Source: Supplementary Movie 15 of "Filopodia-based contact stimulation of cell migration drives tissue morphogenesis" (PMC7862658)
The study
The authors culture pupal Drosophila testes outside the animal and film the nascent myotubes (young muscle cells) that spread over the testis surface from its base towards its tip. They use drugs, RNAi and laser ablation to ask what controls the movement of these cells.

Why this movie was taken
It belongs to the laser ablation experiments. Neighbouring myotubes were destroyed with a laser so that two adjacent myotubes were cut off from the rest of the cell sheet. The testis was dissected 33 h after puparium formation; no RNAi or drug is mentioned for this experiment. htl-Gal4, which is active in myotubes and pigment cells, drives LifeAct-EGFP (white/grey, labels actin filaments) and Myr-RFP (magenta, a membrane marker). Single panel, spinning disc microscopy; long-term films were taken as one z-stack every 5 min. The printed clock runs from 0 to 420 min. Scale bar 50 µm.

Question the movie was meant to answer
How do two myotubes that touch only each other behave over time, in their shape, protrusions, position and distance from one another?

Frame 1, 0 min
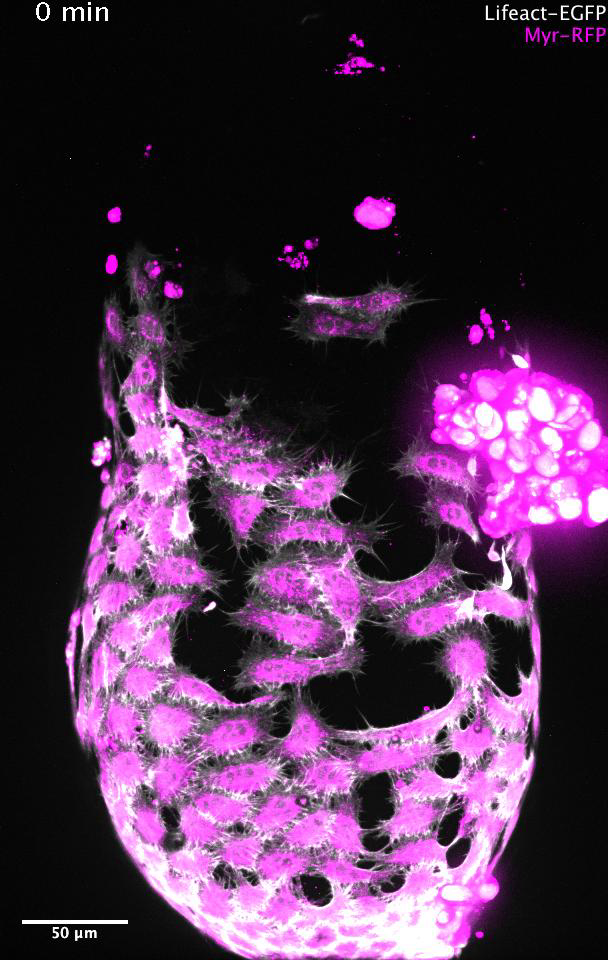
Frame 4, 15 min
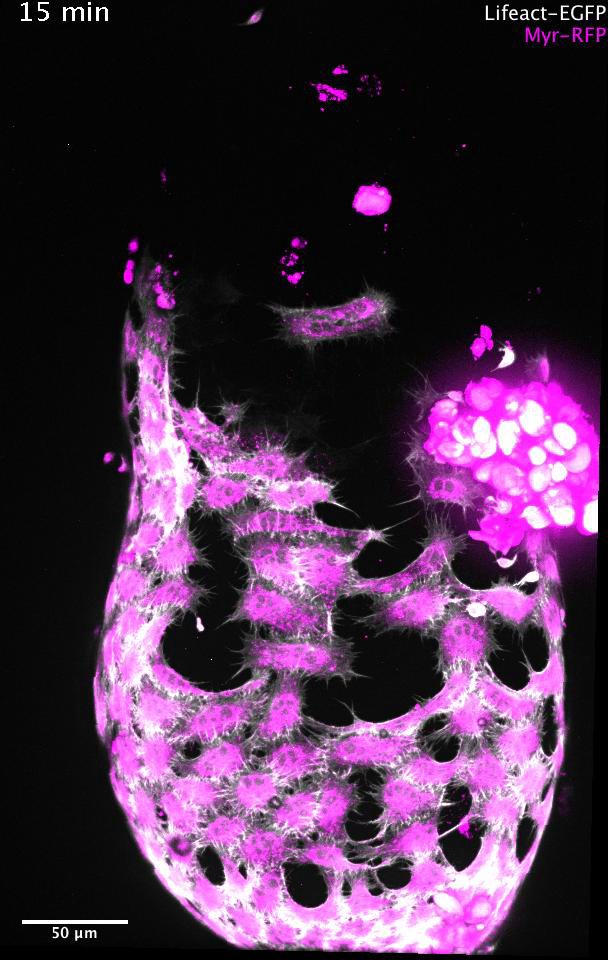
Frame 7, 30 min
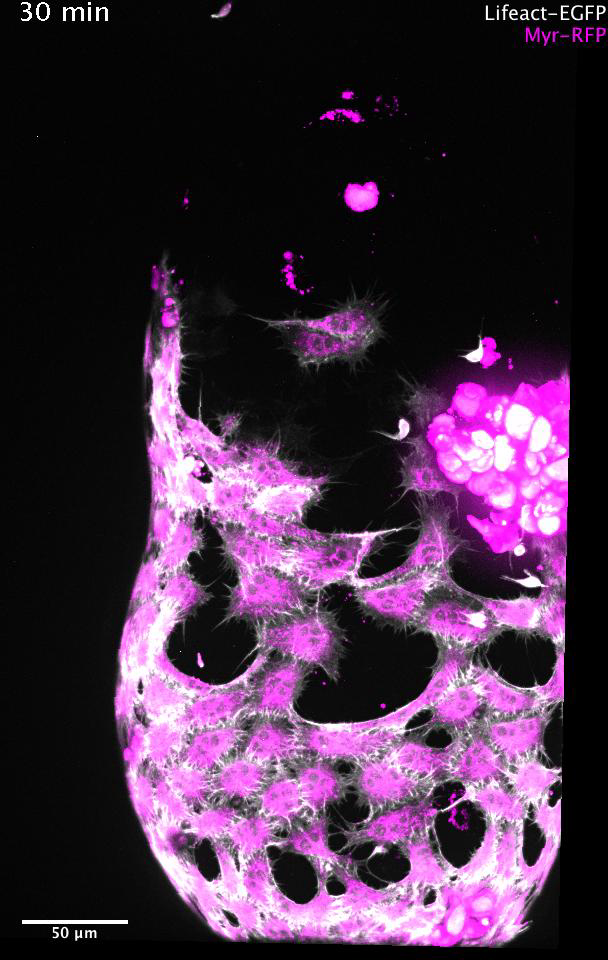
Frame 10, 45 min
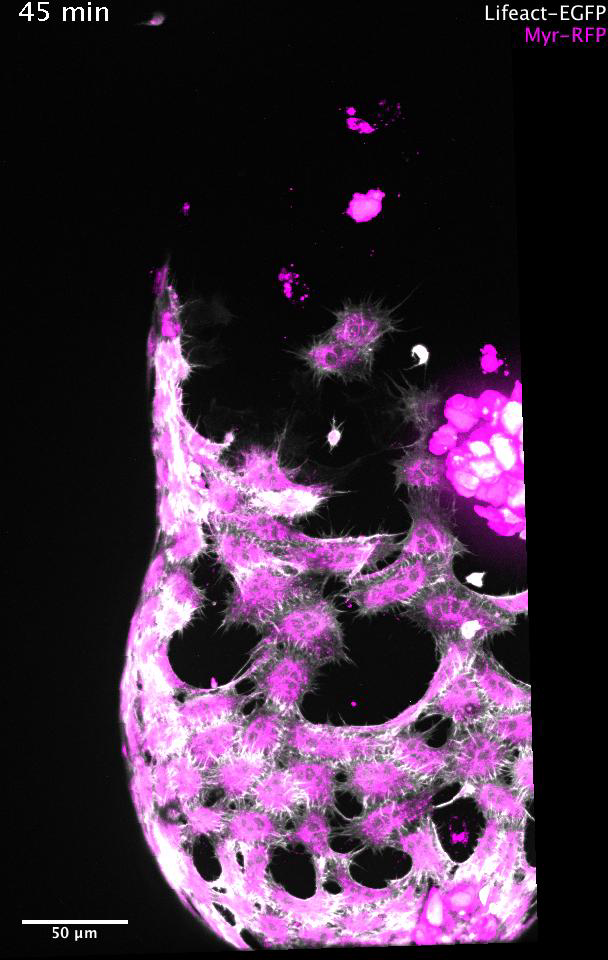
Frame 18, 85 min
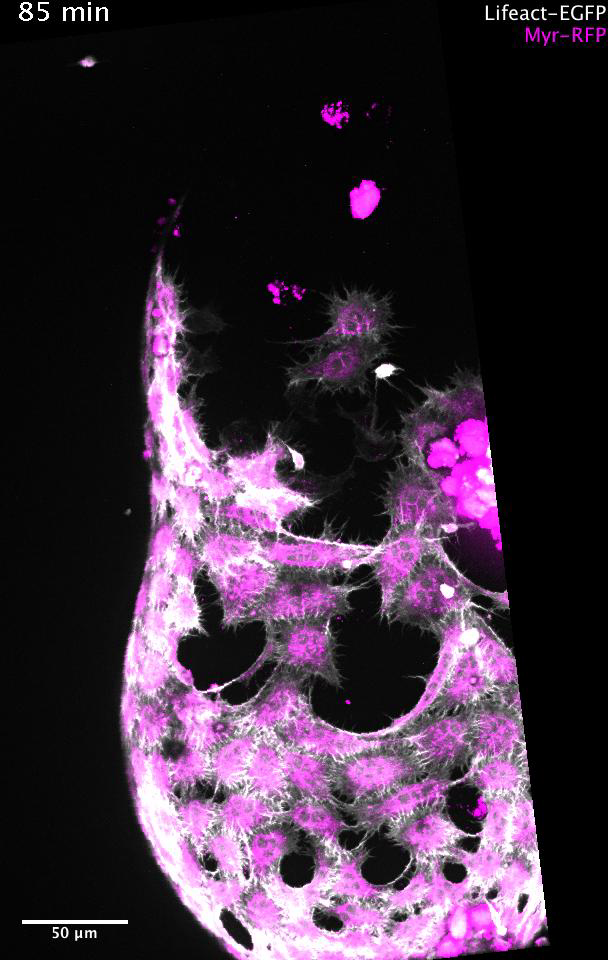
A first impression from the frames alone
Very dim, filopodia-bearing cells lie in spaces that look empty, so the pair may not be fully isolated. Seen: faint cell-like shapes and thin processes appear where the bright sheet is missing. One lies between the pair and the lateral arm early on. An elongated one sits inside the front opening from about 155 min to the end and hardly moves. Small spiky ones lie along the basal margin of the clearing late in the movie. Established: the driver is also active in pigment cells, and laser exposure can bleach without killing. Inference: these could be weakly labelled pigment cells, deeper cells, or bleached myotubes that survived ablation. If they touch the pair, the two-cell interpretation weakens. The staying power of the dim cell in the opening also contrasts with the mobile bright myotubes.

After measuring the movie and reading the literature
Dim living cells touch the supposedly isolated pair
In this one film, the zone said to have been cleared by laser still holds faint, moving cells that brighten over hours, and in the flattened image they bridge the two "isolated" muscle cells to the rest of the sheet for about an hour and a half.

What cannot be tested comes first. The movie is a projection without z-planes, a frame before ablation, a death dye or a cell-type marker. Touch in depth, cell identity and effect on the pair are therefore open, and everything below concerns one film and one pair.

Two myotubes were meant to be cut off from their sheet by laser. The cleared zone is not empty. With raised contrast, small filopodia-bearing cells appear beside the left arm, under the pair and in the front opening, well above blank background.

Four of four followed cells brighten. The left one gains 3.2-fold in 195 min, the sheet 1.25-fold, while the pair stays flat. The two under the pair are less secure, since bright neighbours come close. Of the three placed on Fig. 5h by eye, one is inside the marked ablated area and two at its edge. Pigment cells in Movies 1 and 14 are far larger polygons. The best reading is myotubes that were bleached or injured but survived. This is inference. Movie 10 speaks against a general failure to kill: its target collapses to debris, as Fig. 3o also shows.

The bridge was tested frame by frame. From 55 to 150 min pair and sheet are linked above background in 20 of 20 frames. Digitally deleting the two dim cells breaks the link in 20 of 20, and in 19 of 20 with a smaller box; the same boxes shifted sideways or down break it in 1 and 0 of 20. At 195-215 min there is no link in 5 of 5 frames, so the measure can report separation. From 240 min the pair plainly meets the bright right arm.

Several results limit the claim. In the first 11 frames only 1 is linked. At 155-190 min the link exists in 6 of 8 frames but does not depend on the two dim cells. Missing red label proved uninformative. The elongated cell in the opening does shift baseward, so its immobility is not a firm contrast.

The paper calls such pairs isolated and reports that they neither part nor polarise. Text passages, Figs 3 and 5 and the supplements show no mention of residual cells. Incomplete ablation is an ordinary hazard. This weakens one film as a two-cell test during part of its length; it does not show that the paper's conclusion is wrong.

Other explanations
1) Weakly labelled pigment cells (about 13%). For: htl-Gal4 labels them. Against: in Movies 1 and 14 they are very large polygons; the dim cells are small and separate. No polygons are seen in this movie even at gain 4, which may only mean display clipping.
2) Low-expressing or late-labelled myotubes unrelated to the laser (about 14%). For: brightness rises with time. Against: they lie in or at the edge of the ablated area. Dim myotubes were not counted in an unablated testis, so this is open; none is obvious in Movie 1.
3) Cells in another layer or out-of-focus light (about 5%). Against: sharp filopodia. Overlap in depth remains possible for the contact.
4) Dead remnants (about 3%). Against: moving processes and rising LifeAct. Parts of C look crumpled and may be damaged.
5) Compression, noise or chance bridging. Against for frames 12-31: shifted-box controls and the 0 of 5 separated frames. Not excluded for frames 1-11, where no contact is claimed.

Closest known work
PMC7862658 (opened, in passages): the source paper. Same experiment and film; it treats the pair as isolated. Left as new: dim cells in the ablated zone and their bridge to the pair.
PMC5769643 (opened, searched for ablat/laser/bleach/pigment): same myotubes moving beneath pigment cells; no laser ablation found.
PMC5501159 (not opened, abstract only): photobleaching a nuclear dye to induce cell death in brain; different aim.
PMC11898445 (not opened): mir-276a in testis myotube migration; ablation not mentioned in the abstract opening.
That loss of fluorescence can mimic killing is general background knowledge, not a paper I opened; searches returned no such case in these cells.

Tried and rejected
Automatic pair tracking failed in some frames, so seeds were hand-keyed. A bright wandering blob inflated the unmasked link at frames 18, 19 and 21. The missing RFP in L and B was dropped as evidence after equally dim pixels of the pair showed the same. B's brightness at frames 8 and 11 was dropped because its box overlapped the sheet. Two RFP 'sheet' boxes fell in gaps. An earlier version of this report claimed linkage by dim cells to 170 min; the full count narrows it to 150 min. D's 'staying power' as a contrast was not upheld. Movie 16 was irrelevant.

